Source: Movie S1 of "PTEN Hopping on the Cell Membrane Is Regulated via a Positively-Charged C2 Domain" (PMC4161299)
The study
The authors express PTEN, a phosphatase that shuttles between cytoplasm and plasma membrane, in living Dictyostelium discoideum cells. They change the positive charge of one helix (cα2) in its C2 domain and follow single molecules to test what this helix does in membrane binding.

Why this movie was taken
It is the basic single-molecule comparison of wild-type PTEN and seven mutants. Eight labelled panels: top row PTEN (wild type), PTEN1, PTEN2, PTEN3; bottom row PTEN4 to PTEN7. From PTEN1 to PTEN7, basic residues in the helix are progressively replaced by neutral ones. PTEN carries a HaloTag labelled with the dye TMR (shown in grey). Cells were starved and given cAMP pulses, then flattened under agarose. TIRF microscopy lights only the basal membrane; a spot is a single PTEN molecule while bound there. Frame rate 30 fps (analysis interval 33 ms); no clock is printed. Scale bar 5 µm.

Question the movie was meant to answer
Does the charge of the helix affect the number of PTEN molecules on the basal membrane and how they behave there?

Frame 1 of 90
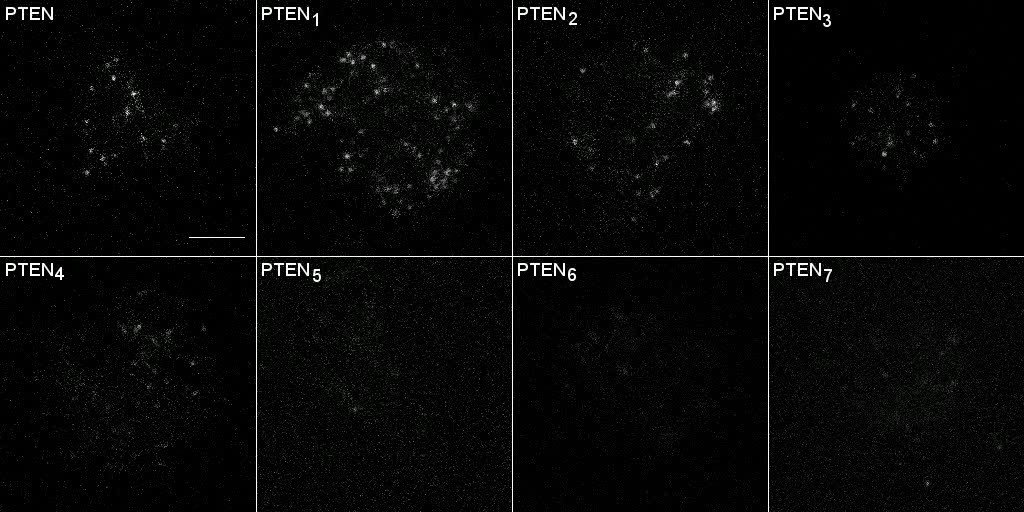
PTEN in these flattened Dictyostelium cells shuttles between cytoplasm and plasma membrane, and it acts only when it docks, removing the 3-phosphate from PIP3 to make PI(4,5)P2. From other work, this confines PIP3 to the front of a migrating cell while PTEN holds the sides and rear. Docking combines several weak contacts: an N-terminal motif that binds PI(4,5)P2, the phosphatase domain, and basic surfaces of the C2 domain that are drawn to anionic lipids. The mutants strip positive charge from one such surface, helix cα2. Only a bound molecule stays in place long enough to register as a TMR spot, since free PTEN diffuses too fast and blurs into haze.

At this instant, wild-type PTEN occupies the basal membrane as about 19 separate molecules. PTEN1 shows about 60, many in patches toward the cell margin, but its cell covers about 2.4 times the area (roughly 205 against 85 µm²), so its density is only modestly higher, about 0.3 against 0.2 per µm². PTEN2 and PTEN3 bind at slightly lower density. PTEN4 has about 16 mostly faint spots on the largest contact area, well under half the wild-type density, and PTEN5 to PTEN7 only one or a few each. Occupancy therefore holds up in the first three mutants and is low from PTEN4 onward. Each panel is one cell, so expression and labelling could contribute, and one frame cannot separate rarer binding from faster release.

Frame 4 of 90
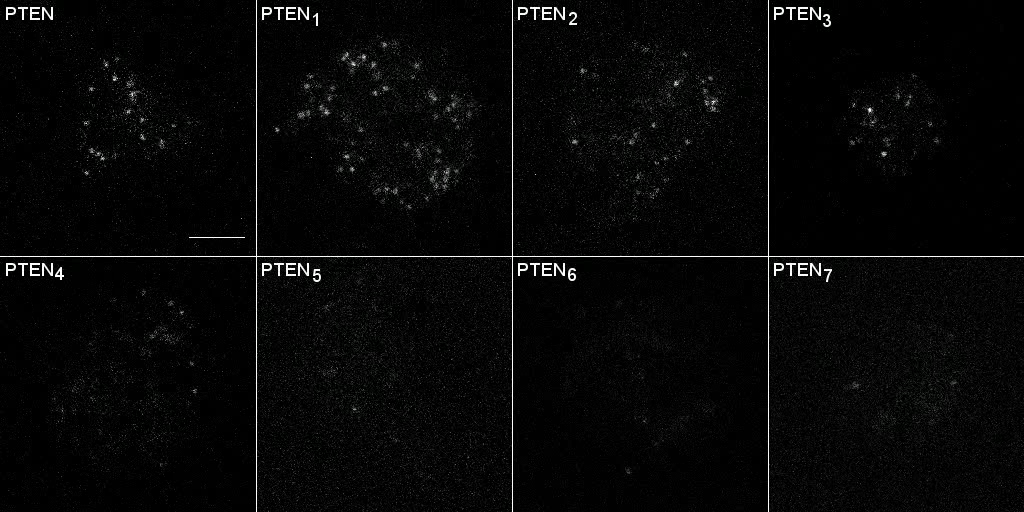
PTEN is exchanging at the membrane while some molecules remain docked across this 100 ms. Several wild-type molecules keep nearly the same place throughout, as do many of PTEN1, including a trio near the cell margin, and some of PTEN2 and PTEN3. They shift little, as expected if lipid contacts slow their diffusion. In PTEN3, a bright molecule docks at frame 3 where the membrane was dark at frame 2, and it stays.

PTEN4 turns over more: two molecules at the margin persist, but most of its fainter spots change between frames, suggesting brief contacts. Even strongly neutralized helices can dock. One PTEN5 molecule holds its place throughout, and PTEN7 keeps a faint molecule near one margin in every frame and gains another on the opposite side at frame 3. The clearest PTEN6 spot, at frames 3 and 4, lies about 2 µm outside the cell's haze, as does a bright PTEN7 spot lost after frame 2, so both are probably fluorophores on the glass and do not count as docking. Low occupancy in PTEN5 and PTEN7 is therefore not explained by every contact being instantaneous, and rarer docking probably contributes. With so few molecules this is tentative, and a lost spot could be bleaching rather than release.

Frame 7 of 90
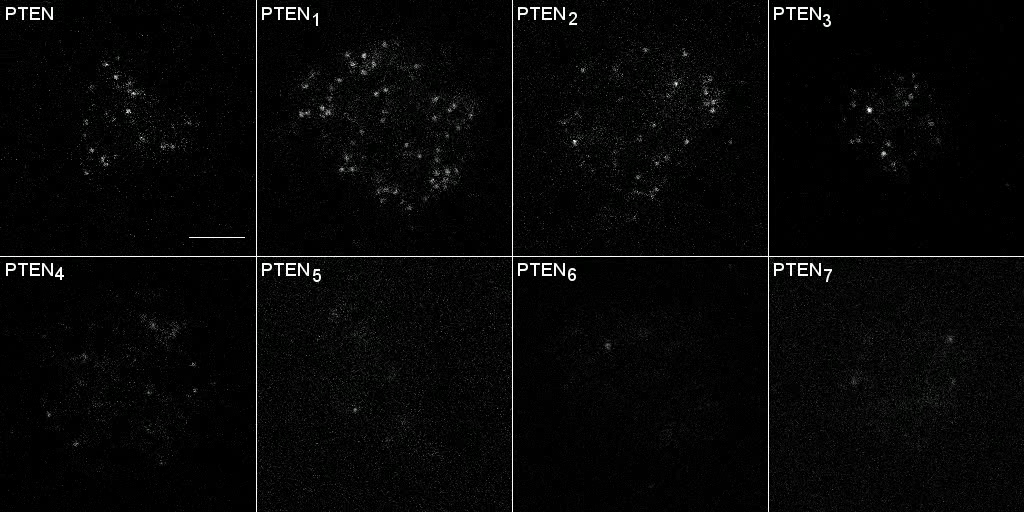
PTEN forms now separate by how firmly they hold as well as by how full the membrane is. About 200 ms after the start, nearly all the clear molecules first seen docked remain for wild-type PTEN, PTEN2 and PTEN3, and most for PTEN1, including PTEN1's marginal trio. PTEN3 also keeps the two bright molecules it has held since frame 3, and others come and go.

PTEN4 has lost most of its starting molecules by now, keeping about a quarter. It still recaptures membrane: molecules leave one stretch of margin as two dock on the opposite side and stay for two frames, so its contacts are not all momentary. PTEN6 shows no clear docked molecule until one lands inside the cell at frame 7. PTEN7 shows a second marginal molecule clearly at frames 6 and 7, and the same PTEN5 molecule is apparently still bound after about 200 ms.

For PTEN4 this turnover points to shorter stays: losing cα2's charge probably weakens the hold on anionic lipids. For PTEN5 to PTEN7 the membrane is so sparse that rarer capture is probably involved too. One cell each cannot exclude lower expression or labelling.

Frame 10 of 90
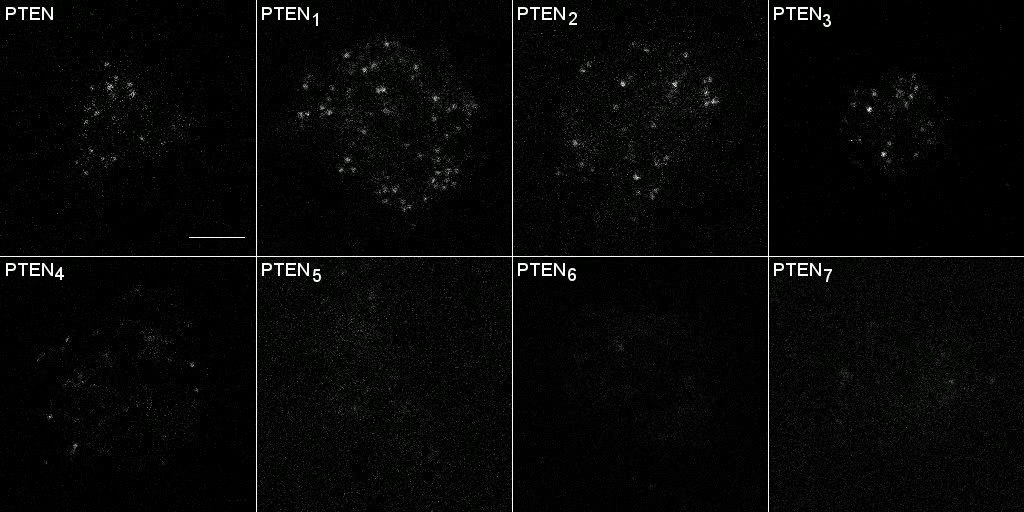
PTEN remains in dynamic exchange, with the well-bound forms replacing lost molecules while the most neutralized helices leave the membrane nearly empty. Wild-type PTEN gives up a small group on one side of the cell by the next frame, while others gather near the opposite margin. PTEN1's trio and PTEN3's two brightest molecules stay docked, and a PTEN2 molecule lands at frame 8 and holds its place through frame 10.

PTEN4 is mixed: four molecules at the margin persist throughout, while fainter interior signals keep changing. Partial neutralization therefore still allows sustained binding, perhaps through the other lipid contacts or where the local lipids favour it.

The long-lived PTEN5 molecule dims at frame 10 but is still detectable at its site, about 300 ms after it was first seen. PTEN6's molecule is gone after one frame, with only a faint spot about 1 µm away at frame 10, which could be a second molecule or the same one landing again. PTEN7 keeps its faint marginal molecule in place while the one opposite is lost. Among the most neutralized forms some stays are brief and some are not, so rarer docking and faster release both remain possible.

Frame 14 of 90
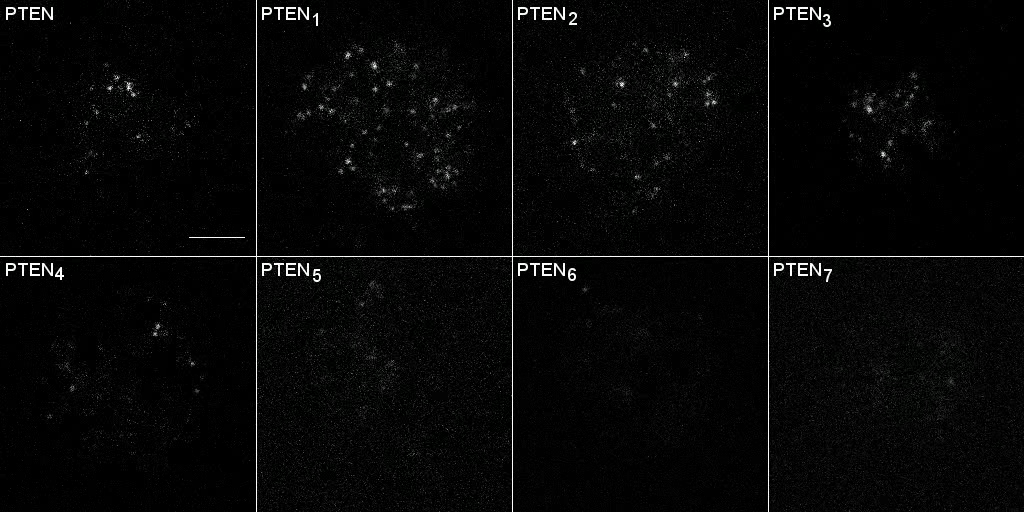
Even strongly neutralized helices can hold PTEN at the membrane after it docks. A PTEN7 molecule stays put from frame 10 through frame 13 and is gone at frame 14, a stay of about 100 ms, while another on the opposite side holds its site in every frame. PTEN5's molecule brightens again at frame 11 and is last seen at frame 13, so it held one place for at least 400 ms. Other lipid contacts probably retain these molecules, so a sparse membrane need not mean that every contact is brief. PTEN6 has no clear docked molecule; the one distinct spot at frame 14 lies just beyond the cell's haze and is probably on the glass.

PTEN4 still captures membrane: it loses one of its four marginal molecules early, then gains a bright pair on another side by frame 13 that persists, while two others remain docked. Wild-type PTEN thins from about 20 molecules to 13, mostly along one side, but keeps a group opposite. PTEN1 to PTEN3 stay well occupied, and a PTEN1 molecule lands at frame 11 and remains. Loss by bleaching is still possible.

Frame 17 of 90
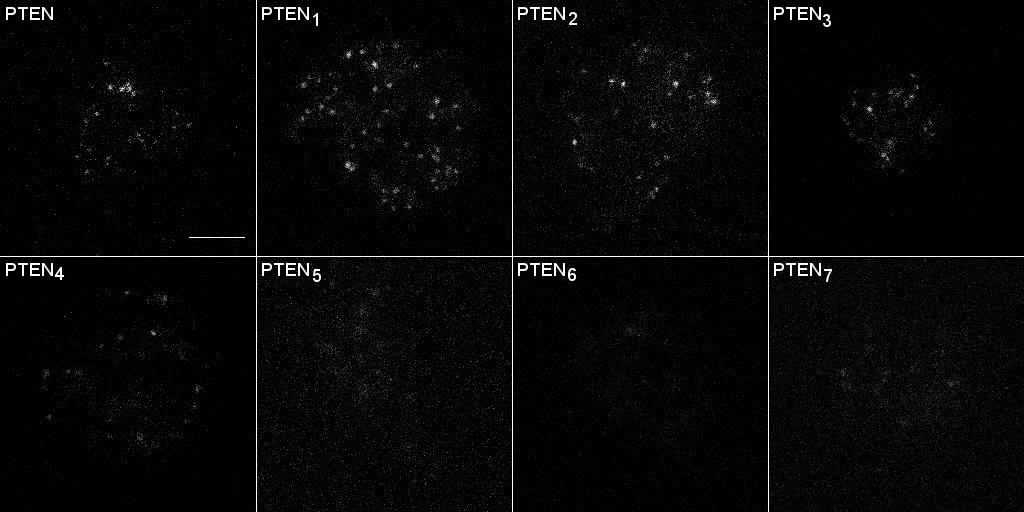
PTEN7 again shows that a largely neutralized helix can stay docked or dock again. The marginal molecule present at frame 14 holds its place through frame 17, and on the opposite side a spot returns at frame 15, and remains, at the very site vacated after frame 13. That is either the same fluorophore blinking or a fresh docking close by. PTEN6 still shows no clear docked molecule inside the cell. PTEN5 shows only diffuse signal; this may be unbound or very briefly bound PTEN, but cell autofluorescence could look the same.

PTEN1's marginal trio comes apart: one member is lost after frame 14, through release or bleaching, and the uppermost slides several hundred nanometres until it merges with its neighbour into one brighter spot by frame 17. Docked PTEN thus drifts slowly along the membrane. PTEN1's total has fallen from about 55 to about 45 since frame 14, partly perhaps by bleaching.

PTEN4 turns over faster here: its bright pair falls to one molecule by frame 16, while fainter molecules appear along other margins. Wild-type PTEN keeps its main marginal group, and PTEN2 retains its isolated marginal molecule and gains a neighbour beside an interior one at frame 17. PTEN3 stays well occupied.

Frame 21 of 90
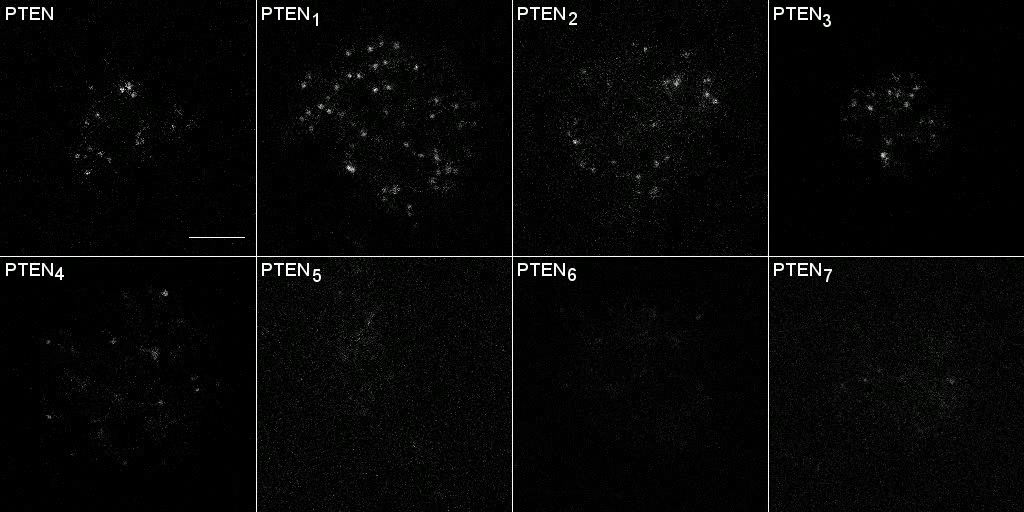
PTEN6 hints that losing cα2 charge can shorten docking as well as make it rarer. A clearly resolved PTEN6 molecule lands inside the cell at frame 18 and is gone by frame 19, like the one-frame visit at frame 7, while PTEN1's brightest marginal spot, two molecules lying close together, and PTEN3's brightest stay put through all five frames. If illumination is alike across cells, bleaching alone is unlikely to explain losses this fast, but two visits are a small sample.

PTEN5 shows a distinct molecule for one frame at frame 18, then another more than 4 µm away that lasts about two frames before weakening. PTEN7 loses one of its two molecules after frame 17; the other remains faintly visible at the same place. PTEN4 is mixed: one margin molecule holds throughout, but a bright interior one leaves after frame 18.

Wild-type PTEN keeps its main marginal group and gains molecules along an adjacent margin. PTEN1 fills a new row near its edge, and PTEN2 loses an interior cluster by frame 21, so turnover continues without emptying these membranes.

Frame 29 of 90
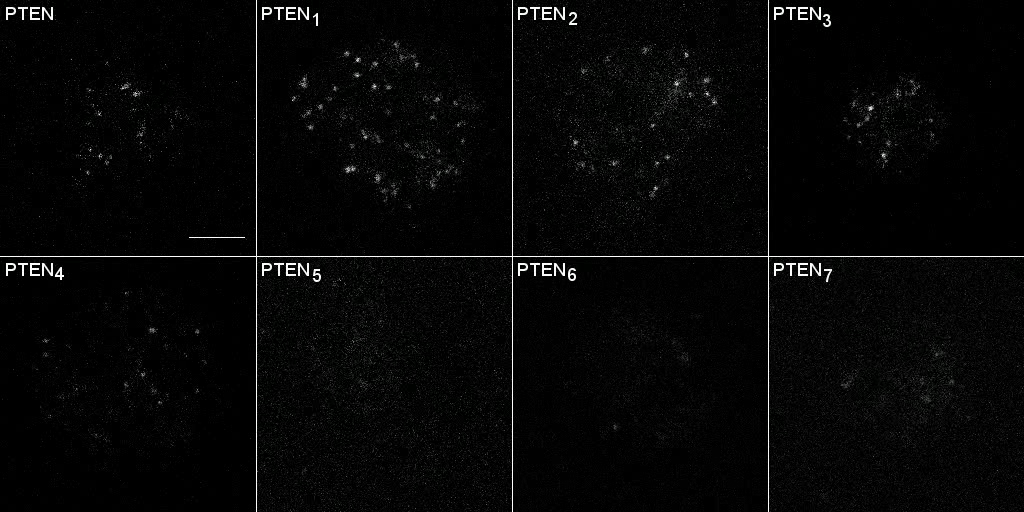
PTEN4 now stands apart by how soon it lets go. Of the clear molecules docked at the start, about half are still held by wild-type PTEN, PTEN1, PTEN2 and PTEN3 after nearly 1 s, but PTEN4 keeps only one of about eleven. It still lands often: it loses its bright marginal molecule at once, keeps another throughout, and fills its interior by frame 29. Shorter stays, or short hops from site to site, probably explain this better than rarer capture.

PTEN6 shows that it too can stay docked. A molecule landing near one margin by frame 26 is still in the same place at frames 28 and 29, at least 100 ms, whereas another seen inside the cell at frame 24 is gone by frame 25. Stays probably vary widely by chance and with which other lipid contacts engage. PTEN7 also has an interior molecule that persists from frame 25 to 28 and weakens by 29. PTEN5 shows only brief, faint signals.

Wild-type PTEN's dense marginal group thins, while PTEN1 to PTEN3 keep their main marginal molecules. In PTEN6 and PTEN7 docking is plainly rare, although expression or labelling could contribute.

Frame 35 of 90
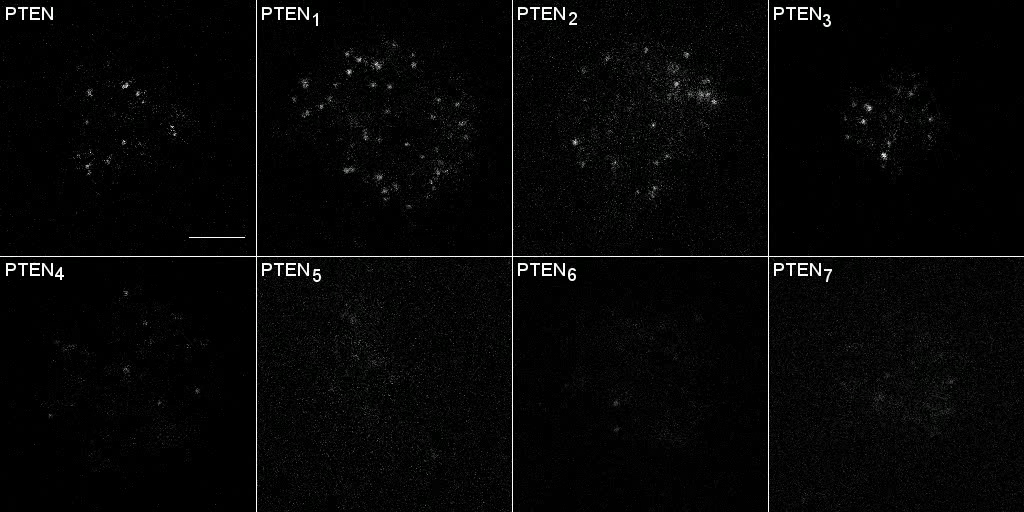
PTEN6 now holds on for far longer than its early visits implied, so a strongly neutralized cα2 does not prevent sustained docking. The marginal molecule first noted at frame 26 stays in place through frame 35, about 300 ms, and a second docks about 2 µm away at frame 32 and also remains. Two neighbours are too few to say whether this side of the cell offers better lipids or chance placed them there.

PTEN7 keeps a marginal molecule in the same place, weakening slightly late, and holds a fainter one on the opposite side from about frame 29. The brightest spot in its field, at frames 31 and 32, lies more than 2 µm outside the cell and is probably on the glass. PTEN5 shows short-lived signals around frames 31 to 33. PTEN4 loses its bright interior molecule but keeps at least three at its margins, so a minority of its contacts are long. Wild-type PTEN and PTEN1 to PTEN3 stay well occupied, and PTEN2 gathers molecules along one margin. Rare docking with widely varying stays describes PTEN6 and PTEN7 best; PTEN4 docks often and mostly briefly.

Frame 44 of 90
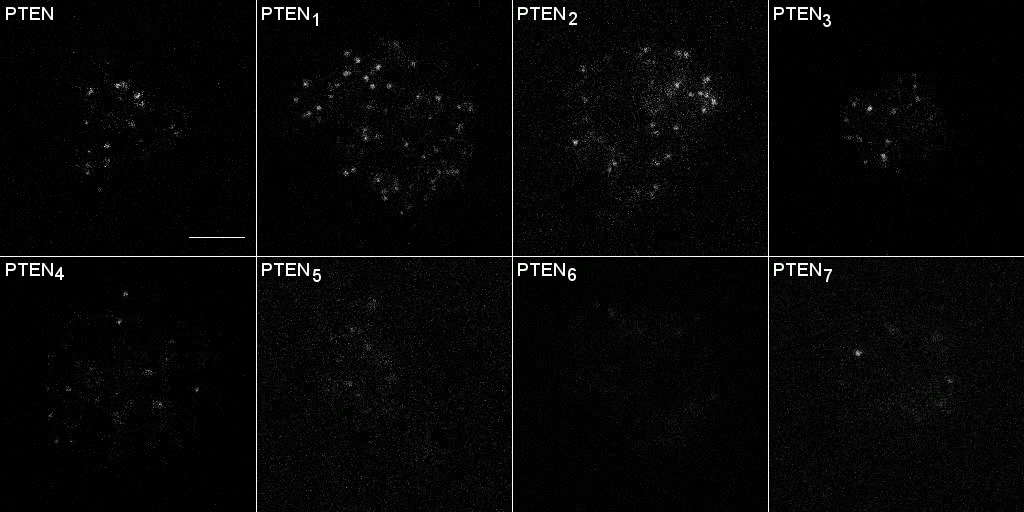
PTEN6 empties while PTEN7 fills, which fits infrequent, chance docking by strongly neutralized helices. PTEN6 loses one of its two neighbouring molecules by frame 37; signal near the other's site blurs at frame 38 and is gone by frame 39, through release or bleaching. No clear molecule refills that spot, so nothing suggests a preferred docking site there.

On PTEN7's membrane a molecule is seen by frame 41, becomes distinct and holds its place through frame 44, at least 100 ms, while another on the opposite side remains faintly visible in one place throughout. The most neutralized form can therefore stay docked, probably through PTEN's other lipid contacts. PTEN5 gives blurred signals near one end of the cell at frames 36 to 38 and a brief, brighter one at frame 41.

PTEN4 loses its interior molecule early but keeps at least three marginal ones. Wild-type PTEN loses a pair along one side yet stays grouped on another margin; PTEN2 holds its marginal cluster, and PTEN1 and PTEN3 remain well occupied. Sparse occupancy is the clear trait of PTEN6 and PTEN7, whose stays are too few to compare in length.

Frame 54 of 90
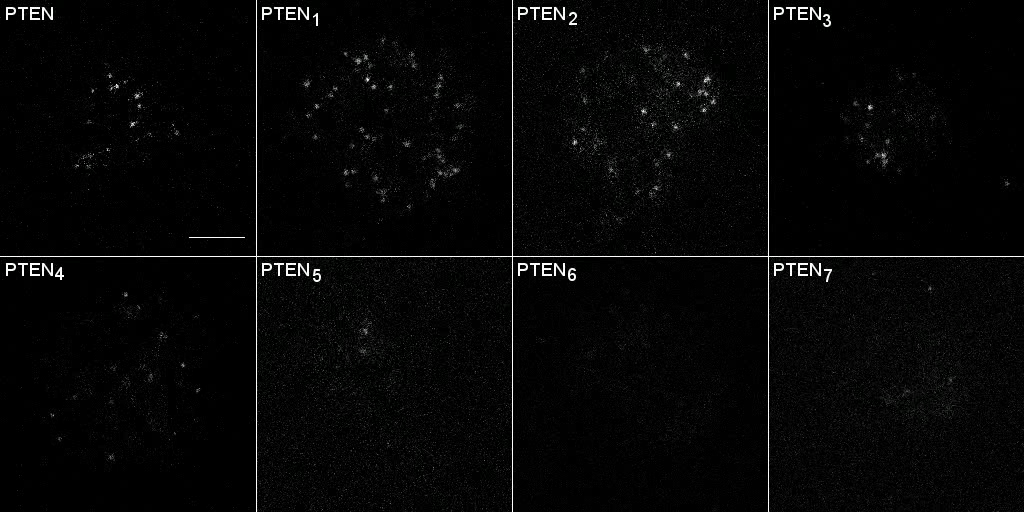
PTEN7 shows again that the most neutralized helix can stay docked: the molecule first seen by frame 41 is in place through frame 50 and gone by frame 51, a stay of about 330 ms. Its fainter partner on the opposite side stays at one site to frame 54, although rebinding or fixed fluorescence there could look the same. PTEN6 holds no sustained molecule for roughly 330 ms, so empty periods dominate its membrane. PTEN5 gives weak, blurred signals in the same small region, which could be repeated brief docking or cell autofluorescence.

PTEN4 keeps several molecules at its margins, one of which loses a close neighbour by frame 49. PTEN2 gains an interior molecule by frame 51 that remains, PTEN3's brightest one stays throughout, and wild-type PTEN and PTEN1 stay well occupied.

Isolated spots also appear beyond the cells, including those of PTEN2, PTEN3 and PTEN7, and are probably stray fluorophores on the glass. In the sparsest panels a one-frame spot is therefore weak evidence of docking, and the sustained stays inside the cell are safer. Rare capture fits PTEN6 and PTEN7, but it does not describe PTEN4, which keeps landing.

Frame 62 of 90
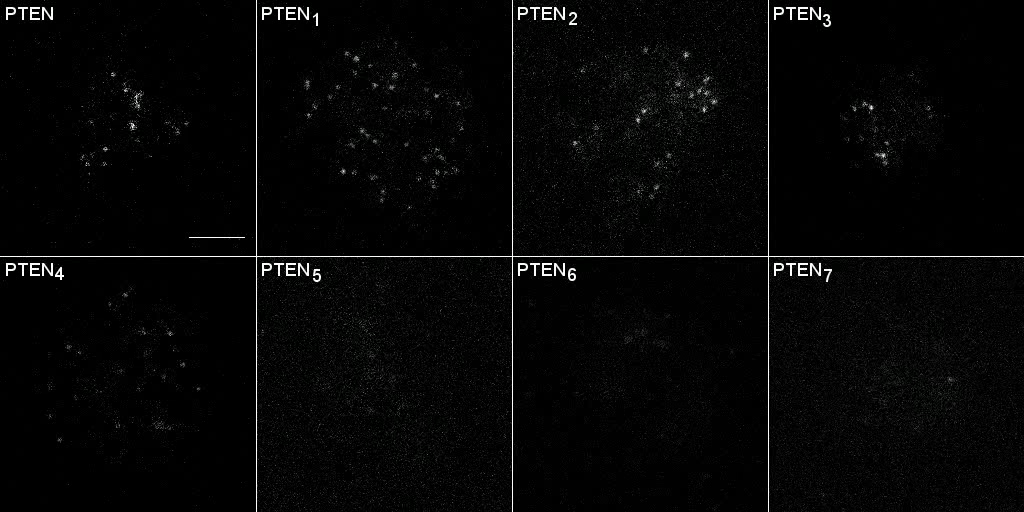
PTEN2 recruits a second molecule beside its settled interior one by frame 58, and both stay docked to frame 62, so a partly neutralized cα2 still captures membrane and holds it. Its isolated marginal molecule, in place with steady brightness since frame 1, and its marginal cluster also persist. Wild-type PTEN thins slightly around frames 57 and 58, then a group refills along one side by frame 61, a fluctuation expected when few molecules exchange. PTEN1 and PTEN3 stay well occupied. PTEN4 keeps several marginal sites filled for about 270 ms, while a brighter interior molecule seen at frames 55 and 56 is gone by frame 57.

PTEN5's blurred pair stays resolved to about frame 57 and then fades away, which makes fixed autofluorescence less likely and brief docking more plausible. PTEN6 shows only weak, diffuse signal. PTEN7's faint marginal spot has been at the same site in every frame since the first, about 2 s. That exceeds the form's other stays but is no longer than many stays of PTEN1 and PTEN2, so one long-bound molecule, repeated docking or fixed fluorescence are all possible. Low occupancy remains the firmest effect for PTEN6 and PTEN7.

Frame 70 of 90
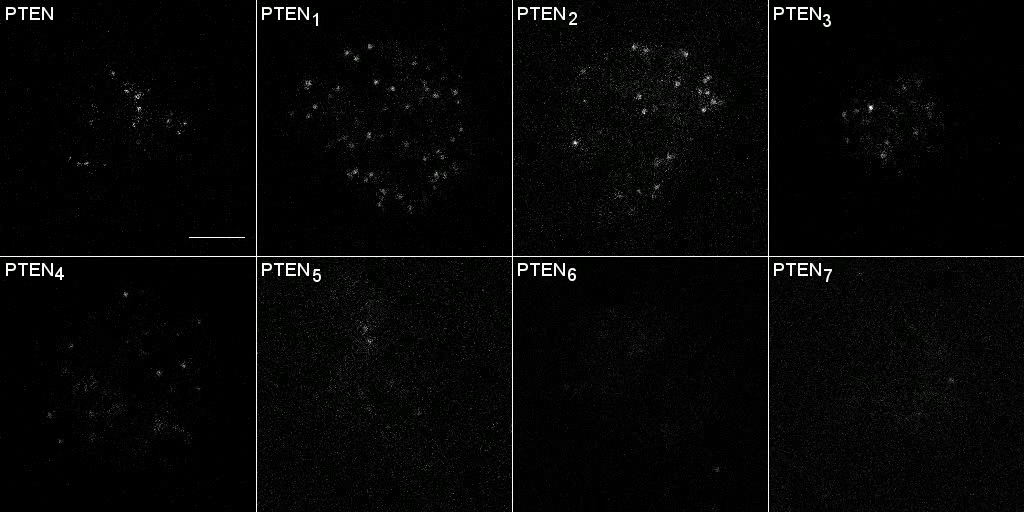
PTEN exchange continues without emptying the well-occupied membranes, while the most neutralized helices again dock only occasionally. PTEN2's isolated marginal molecule stays in place throughout, but its interior pair turns over: one clear molecule remains at frames 67 and 69, and a second stands beside it at frame 70. PTEN3 keeps its brightest molecule as the marginal group near it dims. PTEN1 and wild-type PTEN hold their main groups, and PTEN4 loses a bright marginal molecule after frame 66.

PTEN5 shows a distinct spot from frame 68 and a close pair at frame 70, in the region where its earlier pair faded. Repeated docking there is plausible, but recurrence at one place also suits intermittent autofluorescence. PTEN6 is almost empty from frame 65 to 69. PTEN7 gains blurred interior signals at frames 63 to 66, gone by 67, while its faint marginal spot persists, now about 2.3 s since frame 1. It has drifted only about half a micrometre since then, which suits a slowly diffusing molecule, or a cell that shifts slightly, as well as rebinding or fixed fluorescence. Low occupancy remains the clearest effect for PTEN6 and PTEN7.

